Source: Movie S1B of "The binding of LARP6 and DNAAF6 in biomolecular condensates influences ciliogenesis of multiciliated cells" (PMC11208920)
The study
The authors use Xenopus laevis embryos, whose epidermis carries multiciliated cells with motile cilia, to test what the RNA-associated protein LARP6 and its binding partner DNAAF6 do in these cells. Proteins are depleted by injecting antisense morpholino oligos (MO).

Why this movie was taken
It is one of four movies (S1A–D) of the bead flow assay. A stage 26 embryo is held in a mold, and 10 µm latex beads stained with Sudan black are poured above its head. Images are taken immediately afterwards through a dissecting microscope with a digital camera, for about 5 s. The beads are the small dark dots in the bright buffer; the large dark body is the embryo. There is no fluorescent marker. The four conditions are control MO, dnaaf6-MO, dnaaf6-MO plus wild-type DNAAF6 mRNA, and dnaaf6-MO plus mutant DNAAF6 Q171* mRNA. This one is probably dnaaf6-MO, judging by order only; no label confirms it. Playback speed and scale are not stated.

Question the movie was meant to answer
How do beads move in the fluid beside the embryo's surface, in which direction and how fast?

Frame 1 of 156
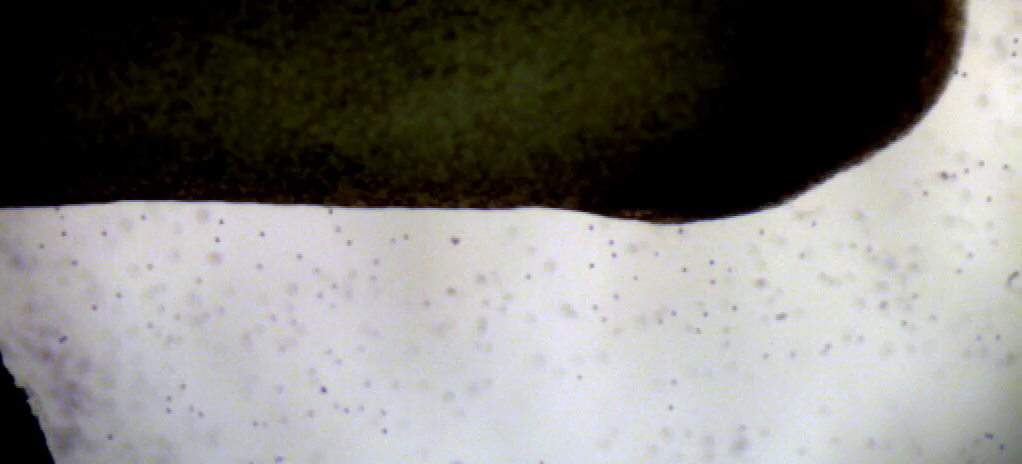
The subject is the ciliated skin of a living stage 26 Xenopus embryo, seen in profile as an opaque, yolky, pigmented body with one rounded end in view. In normal embryos at this stage, multiciliated cells scattered among mucus-secreting cells each carry about a hundred or more motile cilia. Their shared polarity and posteriorly directed stroke (PMC4741028) sweep fluid over the skin, broadly from head toward tail. In companion movie S1A, probably the control, a fast stream runs along the flank toward the matching rounded end, so this end is probably the tail, with the head out of view. Each stroke is powered by axonemal dynein arms, which are pre-assembled in the cytoplasm with help from factors such as DNAAF6 (PMC5309803). Losing DNAAF6 should therefore leave cilia short of working dynein, and the flow weak or absent. If this embryo is the DNAAF6-depleted one, as movie order suggests, that is what the assay tests.

The cilia are too fine to resolve here, so the 10 µm beads report their combined output. Beads lie along the flank, around the rounded end and well out into the buffer, at several depths. The sharp ones are round dots, whereas beads near the skin in S1A blur into streaks within one exposure. That already hints at slow fluid, but only bead displacement can measure it.

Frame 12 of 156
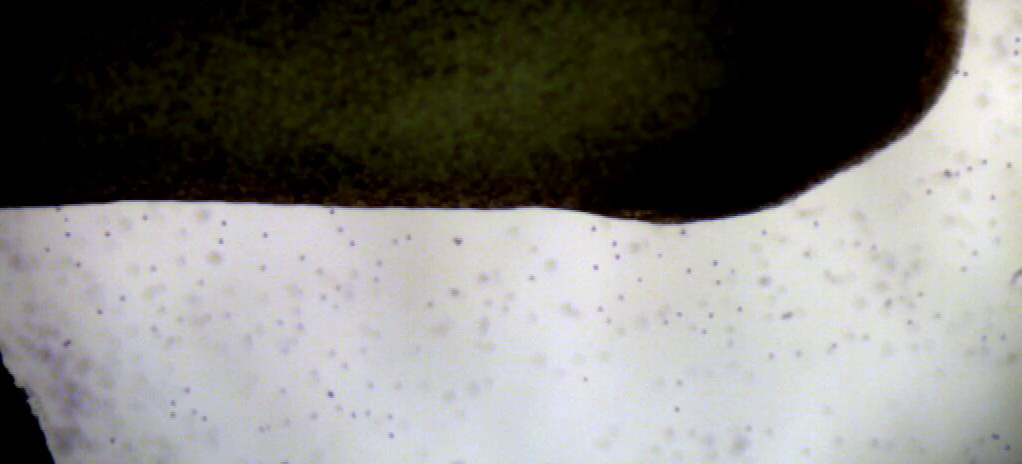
The skin's cilia show no sign of driving a surface current. Over these 11 frames, beads just off the flank creep only a fraction of a bead width, whereas many farther out shift by about a bead diameter or somewhat more, while the embryo's edge stays put. A working ciliated epidermis should give the reverse profile, with the fastest fluid close to the cells, because the cilia push there and viscosity passes the motion outward. The probable control, S1A, shows that profile: its beads cover about six diameters per camera image beside the skin and about three farther out.

Direction does not separate the two embryos. Beads here drift toward the rounded end and slightly outward, the same way as the fast stream in S1A, so this is probably the normal head-to-tail direction. What differs is speed and where it peaks. Motion left from pouring the beads could give a slow drift with the skin acting as a passive wall, and weak ciliary beating could add to it. Either fits dnaaf6-MO. Beads cannot distinguish immotile cilia from weak, uncoordinated or missing ones.

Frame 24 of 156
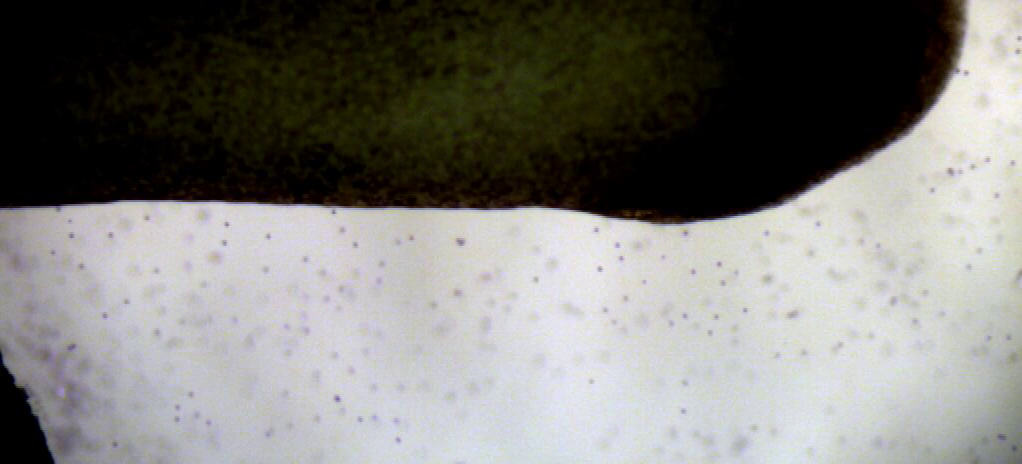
The epidermis still adds no visible thrust to the fluid, and the current alongside it keeps the shape of a passive shear flow. Beads touching the flank hardly move over these 12 frames; those a few bead widths off creep about half a bead diameter or a little more, and sharp beads farther out cover about one or slightly more. If the 156 frames span the roughly 5 s recording, that is probably about 30 µm per second far out and several at the skin. This graded slowing is expected where viscous fluid slides past cells that are not pushing it.

Along the flank the beads drift toward the rounded end and slightly outward, and beyond it they bend around the body contour. Settling alone would not turn them, so the bulk fluid is moving, perhaps left over from pouring. A bead also begins to show at the flank's outline, where none was visible before, so some fluid is probably passing outward from over or under the body. Weak ciliary beating could be part of this drift, so it fits dynein-deficient cilia without proving it.

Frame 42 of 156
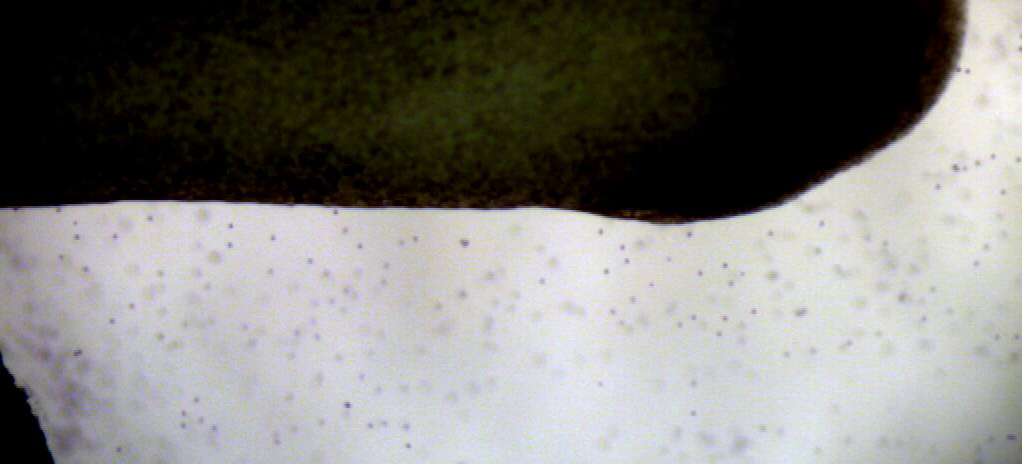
The skin still behaves like a passive wall. Over these 18 frames, sharp beads in open fluid off the flank travel about two bead diameters, those a few bead widths from the cells about one, and those at the surface less than half. Surface beads could be held by mucus, so the slow but freely moving beads just beyond them are the better evidence that the cilia add no detectable thrust.

A bead already showing at the flank's outline slides farther out, and another emerges farther from the rounded end. Such beads probably come from over or under the curved body, so fluid there is creeping outward too.

The drift keeps its pace and direction, bending along the contour at the rounded end, with no bursts or local jets where clusters of beating cells might sit. Within this short span it shows no fading, so residual pouring motion has not yet visibly decayed, or something sustains it, perhaps convection or cilia out of view. The wall-slowed profile does not depend on which end is the head; it remains consistent with dynein-deficient cilia.

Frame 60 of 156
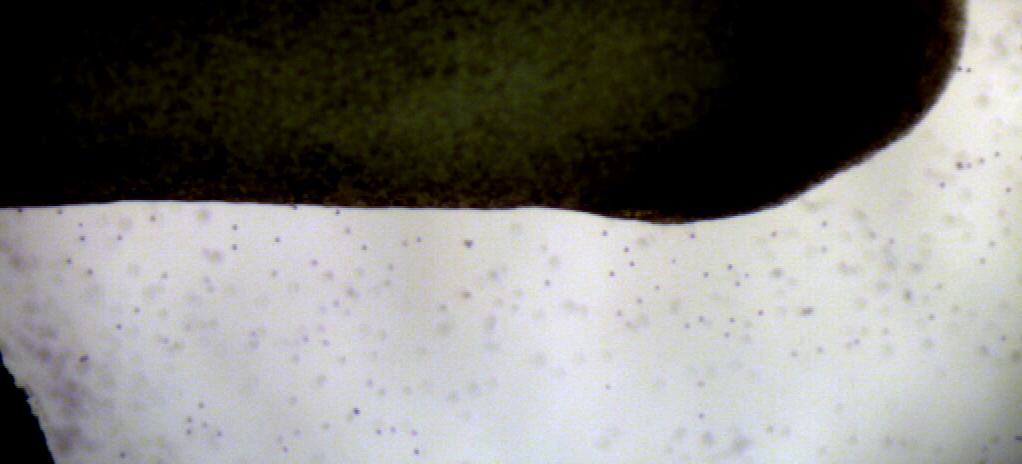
The epidermis still contributes no detectable thrust, and the drift around it begins to slow. Over these 18 frames, sharp beads far from the flank travel a little under two bead diameters, about a tenth less than over the previous interval; those a few bead widths off cover about one, and those nearly touching the cells around half. A slow loss of momentum is what motion left from pouring should show, while cilia beating steadily would hold their pace. The beads advance in small, even steps across the field, which come from repeated video frames rather than ciliary beats.

The beads closest to the skin do creep toward the rounded end, so mucus is probably not gluing them in place.

Many blurred beads stay almost still even well away from the embryo, probably because they rest on or near the mold floor. Fluid is thus slowed there too, as expected of a bulk current confined by passive surfaces. The skin behaving like another such surface fits cilia short of dynein, but cannot by itself exclude weak or disorganised beating.

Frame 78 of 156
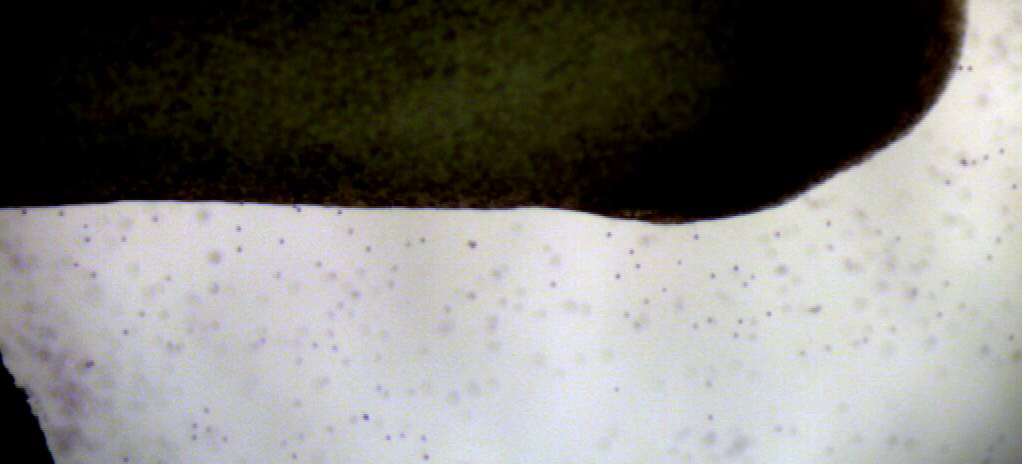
The ciliated skin still generates no visible current of its own, and about halfway through the movie the surrounding drift continues, slightly slower than at the start. Over these 18 frames, sharp beads far from the flank travel nearly two bead diameters toward the rounded end, and those beyond it still turn along its contour.

The slow layer beside the cells needs a qualification, however. Beads apparently touching the epidermis advance roughly half to two-thirds of a diameter, not far short of those a few bead widths away, so speed does not fall cleanly to zero in this projected view. Because the embryo is rounded, these beads are probably above or below its widest level and farther from the cells than they look. Another bead coming into view at the flank's outline during this interval supports that. Weak ciliary motion cannot be ruled out. Even so, the slowest flow remains next to the skin, which argues against vigorous cilia and still fits defective dynein assembly.

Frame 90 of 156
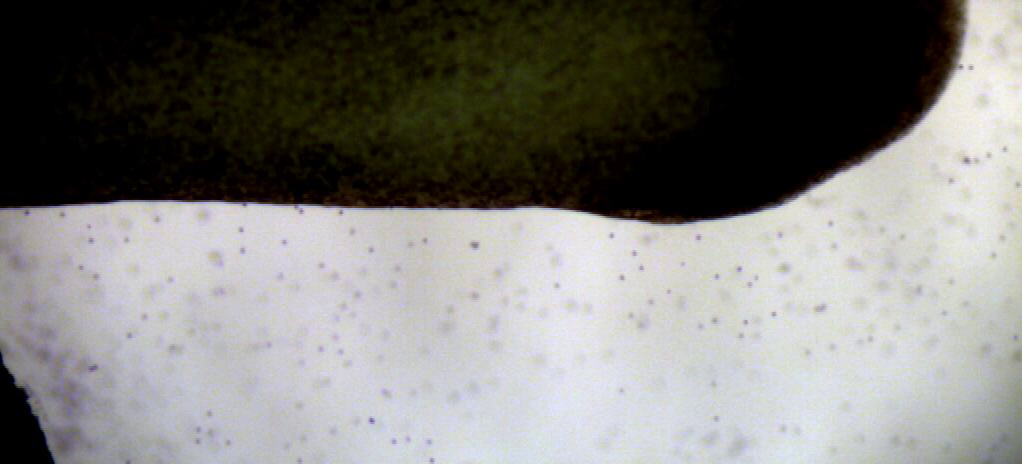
The epidermis still drives no visible current, and the drift runs about a tenth slower than in the first second or so. Over these 12 frames, sharp beads far from the flank move slightly more than one diameter toward the rounded end, and those a few bead widths off a little over half. Beads seeming to touch the skin vary from almost nothing to about half a diameter. None outruns the fluid farther out, as a strong ciliary sweep would require. Two beads beside the rounded end creep about a quarter of a diameter, similar to the slower beads at the flank, so the slow layer extends around that end. The uneven surface speeds probably reflect different depths around the curved body, though patchy weak beating would look similar.

The loss of pace is gentle. If the fluid is only millimetres deep, viscosity should damp pouring motion within about a second or so, so residual pouring alone would have to be unusually persistent. Convection, slow drainage or weak cilia, perhaps out of view, may sustain part of it. The wall-slowed profile still fits dynein-deficient cilia, without proving it.

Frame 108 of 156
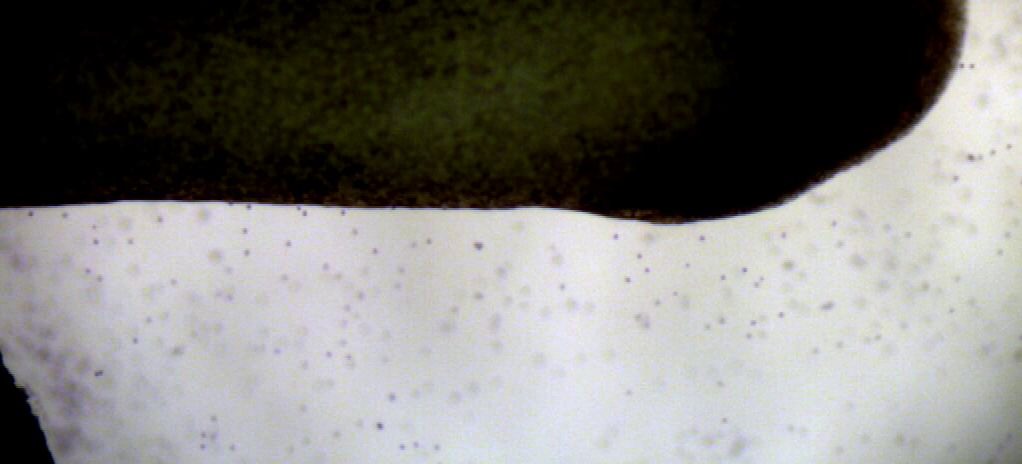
The epidermis still shows no surface current of its own, and the drift keeps its direction while losing a little more speed, now about 15% below its starting pace far from the skin. Over these 18 frames, sharp far beads travel a little over one and a half bead diameters. Beads a few widths off move a little under one, and those seeming to touch the skin between about half and three-quarters. The two beads beside the rounded end advance about a third of a diameter.

Another bead emerges at the flank's outline, and its neighbour there slides toward the rounded end while pulling slightly away from the body. These beads are probably crossing above or below the embryo's widest level and do not sample the fluid at the cilia tips. That weakens the innermost beads as evidence for sluggish fluid beside the multiciliated cells. The broader gradient still argues against vigorous ciliary pumping, since in the probable control the fastest beads run beside the skin. This is as expected if axonemal dyneins are missing, but weak beating would go unseen.

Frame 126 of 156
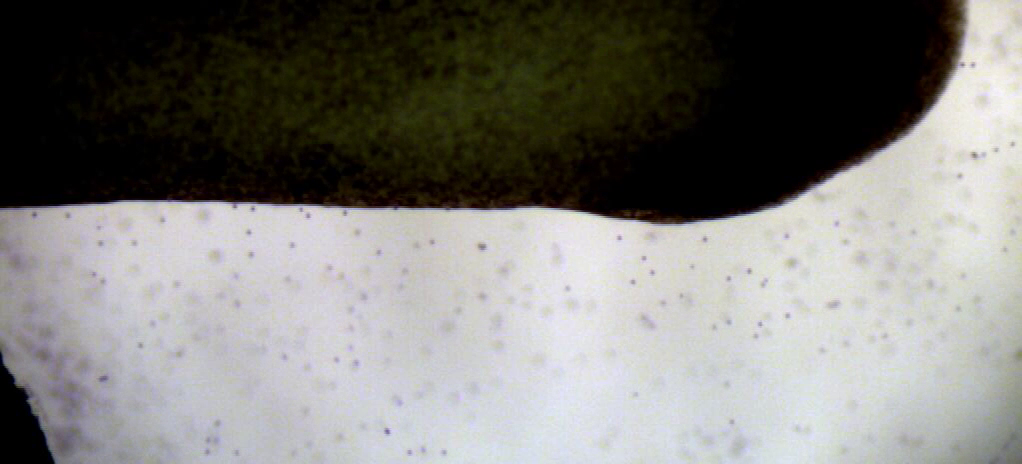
The epidermis still adds no detectable thrust, and the drift continues in the same direction, about a fifth slower than at the start far from the skin. Over these 18 frames, sharp far beads travel a little over one and a half bead diameters, while those a few widths off cover a little under one. The bead that was emerging at the flank's outline is now clear of it, supporting the view that such beads pass at another depth.

The outward part of the drift also depends on distance from the skin. Along the trunk, far beads move strongly outward as well as toward the rounded end, but near ones slide more nearly parallel to the cells, and beads beyond the rounded end curve along it. Fluid cannot cross the epithelium, so this shows external flow steered around the body. It would hold whether or not cilia beat, and the probable control has an outward component too, so the slow near-skin layer is what bears on dynein function. Against the fast near-skin stream of that control, this layer fits weak or absent beating.

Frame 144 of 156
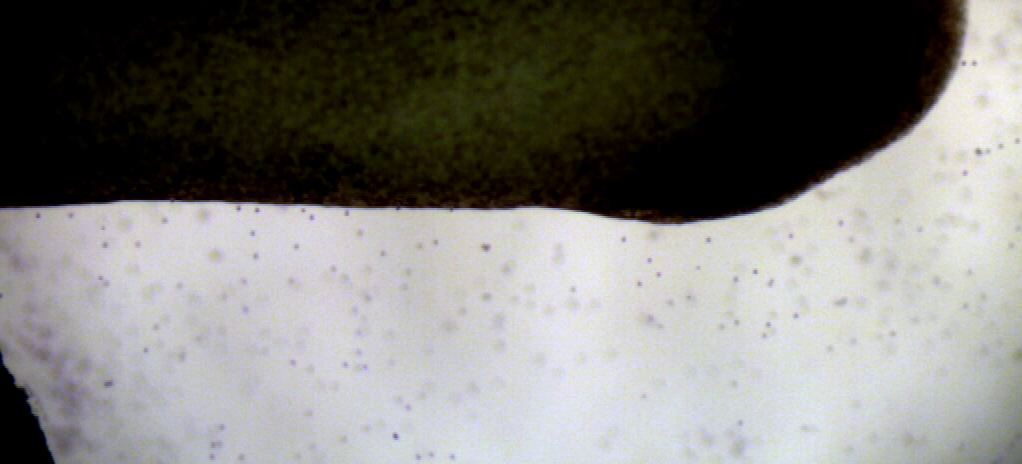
The epidermis still sets up no surface stream, and the slow, passive-looking drift continues at its reduced pace. Over these 18 frames, sharp far beads advance about one and a half to two diameters, and those at the flank about half to three-quarters. Two beads beside the rounded end move a little less than the flank beads, while others farther out there still curve along the contour. Another bead comes into view at the flank's outline, so fluid is still creeping outward from over or under the body.

The beads are too large for Brownian motion to matter (well under a micrometre in this time), so even the creep near the skin is fluid carrying them. If the whole movie spans about 5 s, that is roughly 30 µm per second far out and 10 at the flank. By the same yardstick, beads beside the skin of the probable control, S1A, travel about 300 µm per second, close to the roughly 400 reported for stage 32 epidermis (PMC8233316). The shortfall fits cilia lacking most dynein-powered beating, as expected for dnaaf6-MO, but neither the beads nor the unconfirmed label shows that dynein is missing.

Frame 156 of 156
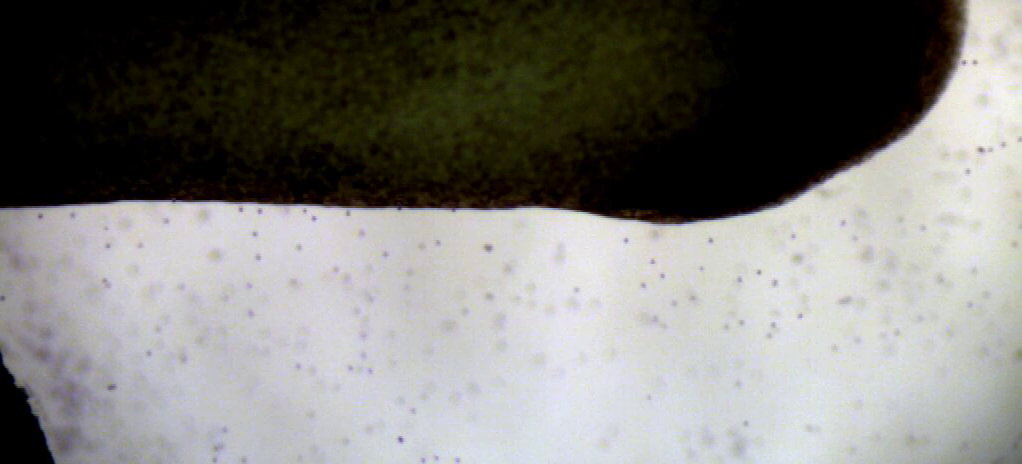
The ciliated epidermis ends the recording as it began, setting up no current of its own. Over these last 12 frames, beads far from the flank move slightly more than one diameter toward the rounded end, those at the flank about a third to a half, and the pair beside the rounded end about a quarter. The embryo's outline stays fixed, so body twitching, which can begin around this stage, is not stirring the fluid.

Across the movie the drift never reverses or surges. It fades by about a fifth far from the skin and about a tenth a few bead widths off, and stays slowest beside the cells. That argues against strong, coordinated ciliary pumping, whichever end is the head. If this is the dnaaf6-MO embryo, a likely explanation is that poorly assembled axonemal dyneins leave cilia unable to generate enough force. Missing, sparse or misoriented cilia could produce the same bead tracks. The companion movies match that reading, with near-skin streaming in S1A and S1C, the probable control and rescue, and slow drift in S1D, the probable mutant rescue. Direct imaging of cilia would be needed to identify the defect.

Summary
In normal *Xenopus* epidermis, multiciliated cells scattered among mucus-secreting cells beat polarised cilia and sweep fluid broadly from head to tail. Axonemal dyneins power the strokes, and DNAAF6 helps assemble them in the cytoplasm. This embryo's skin generated no visible surface stream in any of the 156 frames (about 5 s if the movie spans the recording).

From frame 1 to 156, sharp beads far from the flank drifted about 15 bead diameters (up to 20), those a few bead widths off about seven to nine, and those at the outline about four, or roughly 30, 15 and 8 µm/s. They moved toward the rounded end, probably the tail, and bent along its contour. The embryo stayed still.

The drift held its pace until about frame 42 (about 1.4 s) and then faded, by about a fifth far out and a tenth near the skin. Residual pouring motion is therefore a good candidate for part of it. Weak or absent ciliary pumping fits dynein-deficient cilia, but the cilia themselves were not visible.

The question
Beads move slowly and smoothly toward the rounded end, with an outward component that is strongest far from the trunk. They are slowest near the flank, the reverse of strong ciliary pumping. Comparing frames 1, 42, 78, 126 and 156 shows this.

The companion movies supply the contrast. In S1A, probably the control, beads run the same way but are fastest beside the skin, at about 300 µm/s by the same yardstick, some 15–30 times the near-skin speed here. S1C also streams along the flank, and S1D drifts slowly like this embryo. This fast, slow, fast, slow sequence fits the order control, dnaaf6-MO, rescue, mutant, though no label confirms it. So the loss here is of speed and of the near-skin maximum, not a reversal. Cilia normally beat toward the tail (PMC4741028), which is why the rounded end is probably the tail. The µm/s values assume a 5 s span and use bead size as the scale, and each condition is one embryo.

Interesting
Background drift fades but does not stop. Far beads slow by about a fifth, beads near the skin by about half as much. The fluid may be losing pouring momentum, with convection or weak cilia sustaining the rest. I am confident of the slowing, not of its cause. Longer recordings with a dead or deciliated embryo would test it.

Beads emerge one after another at the flank's outline, the first by frame 24 and others up to about frame 132. Fluid probably passes over or under the body and outward, so cilia on hidden faces could contribute. I am confident beads emerge, unsure what moves them. Depth-resolved tracking over the skin would tell.

The drift runs in the same direction as the probable control's ciliary stream. Residual beating too weak to make a near-skin maximum could therefore be part of it, or pouring from the head end could push all embryos' beads the same way. The shared direction is clear, the cause a guess. High-speed cilia imaging with acetylated tubulin and dynein-arm staining, compared with controls, would separate them.

